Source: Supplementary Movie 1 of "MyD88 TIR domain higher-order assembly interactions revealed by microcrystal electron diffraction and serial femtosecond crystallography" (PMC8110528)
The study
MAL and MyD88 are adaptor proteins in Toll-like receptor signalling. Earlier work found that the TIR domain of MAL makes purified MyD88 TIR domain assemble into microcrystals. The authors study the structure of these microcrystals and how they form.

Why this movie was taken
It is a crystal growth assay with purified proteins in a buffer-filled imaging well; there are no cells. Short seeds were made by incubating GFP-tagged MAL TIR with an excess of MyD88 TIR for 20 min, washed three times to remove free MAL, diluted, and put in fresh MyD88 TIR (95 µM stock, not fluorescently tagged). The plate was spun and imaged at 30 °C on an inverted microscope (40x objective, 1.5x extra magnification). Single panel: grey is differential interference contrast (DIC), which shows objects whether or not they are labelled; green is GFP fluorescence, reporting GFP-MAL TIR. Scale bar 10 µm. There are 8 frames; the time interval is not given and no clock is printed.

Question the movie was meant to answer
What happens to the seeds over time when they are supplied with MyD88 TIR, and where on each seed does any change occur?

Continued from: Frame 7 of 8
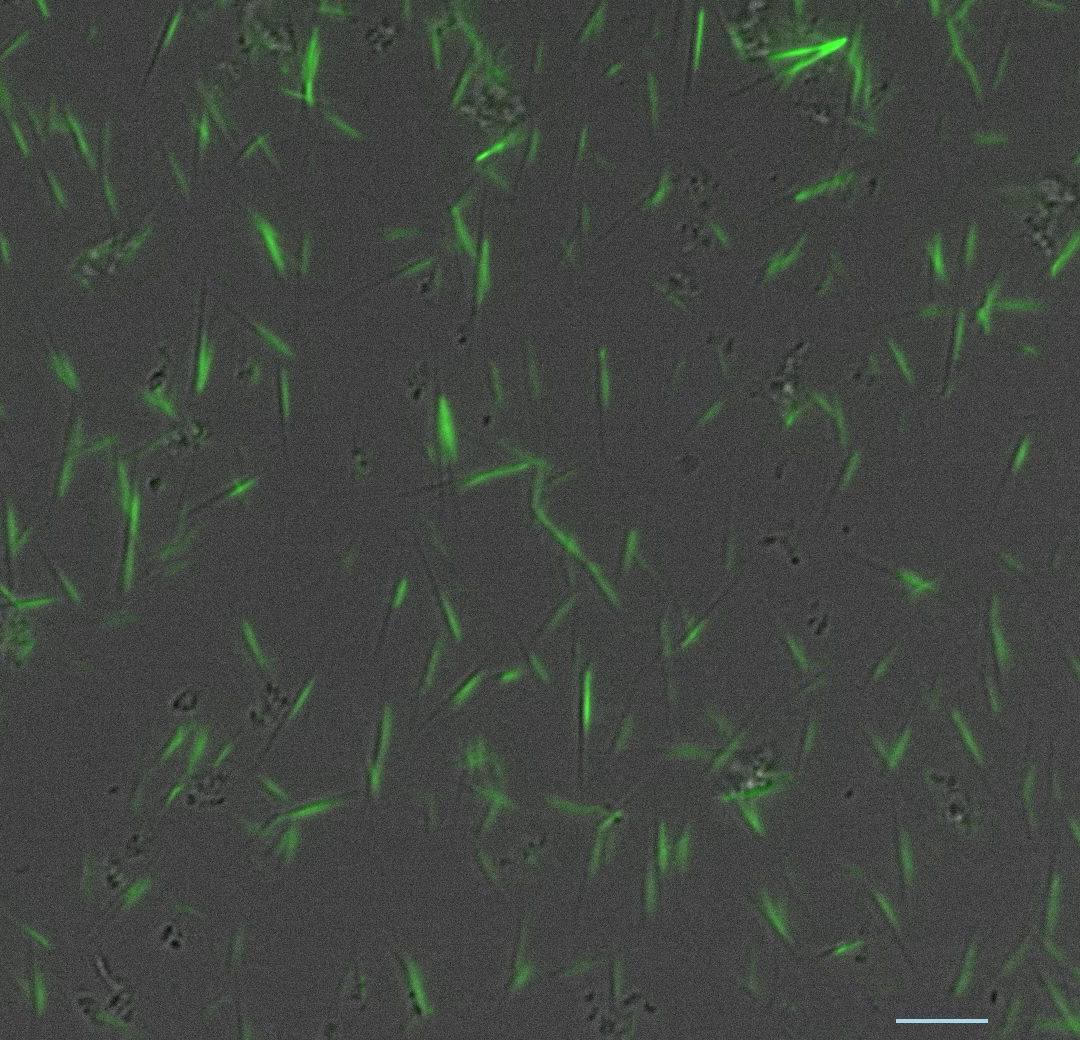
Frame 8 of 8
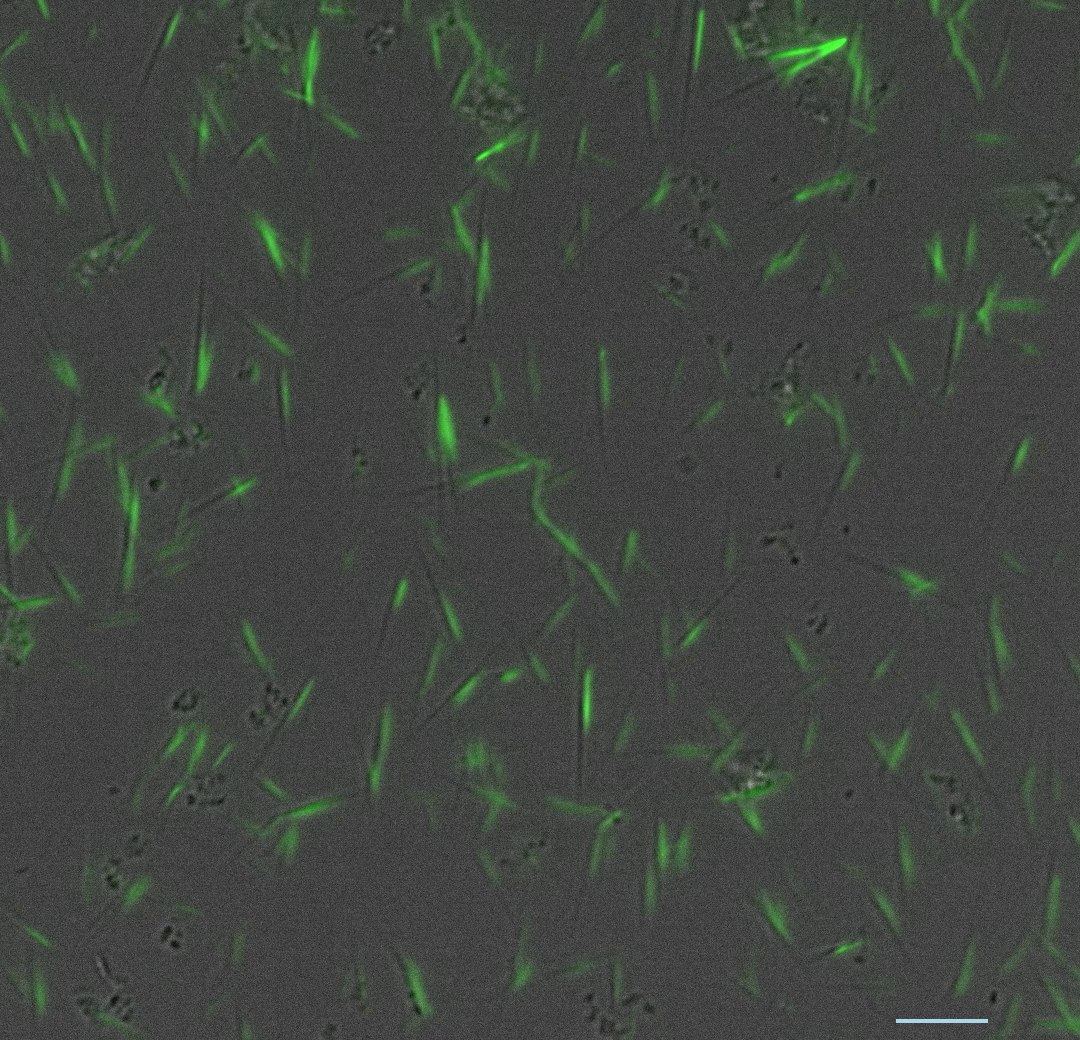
MyD88 TIR changes the assemblies only a little over this interval. Averaged over the clearest tails, the new lattice barely advances, after steady gains in every earlier interval. The tail below the bright lower-centre rod and those on the short rods to its left reach at most about 1 µm farther, the chain's tail keeps its length, and the cross-shaped seed's tail has run up to a faint seed lying across its path, so its end is hard to follow. Focus is about the same as in the last frame, so it does not explain the small gain. Free MyD88 TIR may be running low, but a shorter wait between these two images would look the same.

Over the whole movie, the seeds act as templates. Untagged MyD88 TIR extends their tips into long, thin crystals, while GFP-MAL TIR stays in the original segment and the flanks do not visibly thicken. Most clear tails leave one end, as a polar lattice with one favoured growing face would predict. The large bright rod just above the chain is an apparent exception, with one line above and two side by side below. A faint second seed lies along its flank, so it is probably a bundle whose members point in opposite directions. In cells, similar directional templating could let a little MAL recruit many MyD88 molecules.

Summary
TIR domains of the Toll-like receptor adaptors MAL and MyD88 can assemble by templating: an ordered seed presents a surface on which further subunits dock. Each seed here was made with GFP-MAL TIR and MyD88 TIR, then supplied with untagged MyD88 TIR. In frame 1 the seeds are tapered rods, mostly 4–7 µm long, without clear tails. Short candidate extensions appear in frame 2, and by frame 3 several seeds carry thin, GFP-poor ones. MyD88 TIR goes on adding along the seeds' axes through frames 4–7, by roughly 1 µm or a little less per frame, so that many tails rival their seeds in length. The average tail barely advances in frame 8 although focus is steady, so growth may be slowing, unless that interval was shorter. GFP stays in the original segments, which neither lengthen nor visibly thicken and dim by only about 12% overall, while the tails carry no GFP above background. New MyD88 lattice therefore probably propagates from its own tip, without needing MAL there. No elapsed times or rates per minute can be given because the frame interval is unknown.

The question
Supplied with MyD88 TIR, many seeds elongate by adding GFP-poor crystal at their tips, with no detectable growth along their flanks. Of 40 well-separated seeds examined, 24 gained a clear tail at one end, 3 at both and 13 at neither. Tails point in different directions across the field, so flow is an unlikely cause and a polar lattice with one fast-growing end is likely. Other work agrees: MyD88 TIR crystals seeded by TLR2 TIR also elongate from one end, and modelling favours incoming subunits docking by their EE surface onto the BB surface of the last one (PMC11394124). The two strands of the MAL-induced assembly run parallel, which gives it two unlike ends (PMC13276377). Frame 1 gives the baseline, frame 3 the first clear tails, and frames 4–7 their continued lengthening. The movie clearly answers that growth occurs at tips, but only mostly shows that it is one-ended: some seeds show no tail, thin lines are easily missed, and a few rods have lines at both ends. The tails' MyD88 identity is inferred from the supplied protein.

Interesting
Seeds differ in response: some carry long tails by frame 8, while similar neighbours show none. Their tips may be damaged, blocked or inactive. I am unsure, because DIC contrast depends on focus and orientation. Adding MyD88 TIR with a second fluorescent tag and imaging in three dimensions would reveal hidden tails.

The bright rod above the chain has a line above it and two side by side below, with a faint second seed along its flank. It probably bundles oppositely oriented crystals rather than growing from both faces. A rod near the upper centre is harder to explain: a short lower line appears by frame 2 and then nearly stops beside debris, while a longer upper line grows later. Confidence is moderate for the first and low for the second. Electron microscopy of the same seeds, or two-colour pulses on isolated single crystals, would distinguish these.

Tails look narrower than the seeds they leave, notably on the rod left of centre. Growth may continue from a tapered tip, or only some strands of a bundled seed may extend. Confidence is moderate, because GFP blur widens seeds. Electron microscopy across the seed–tail junction would measure true width and lattice continuity.

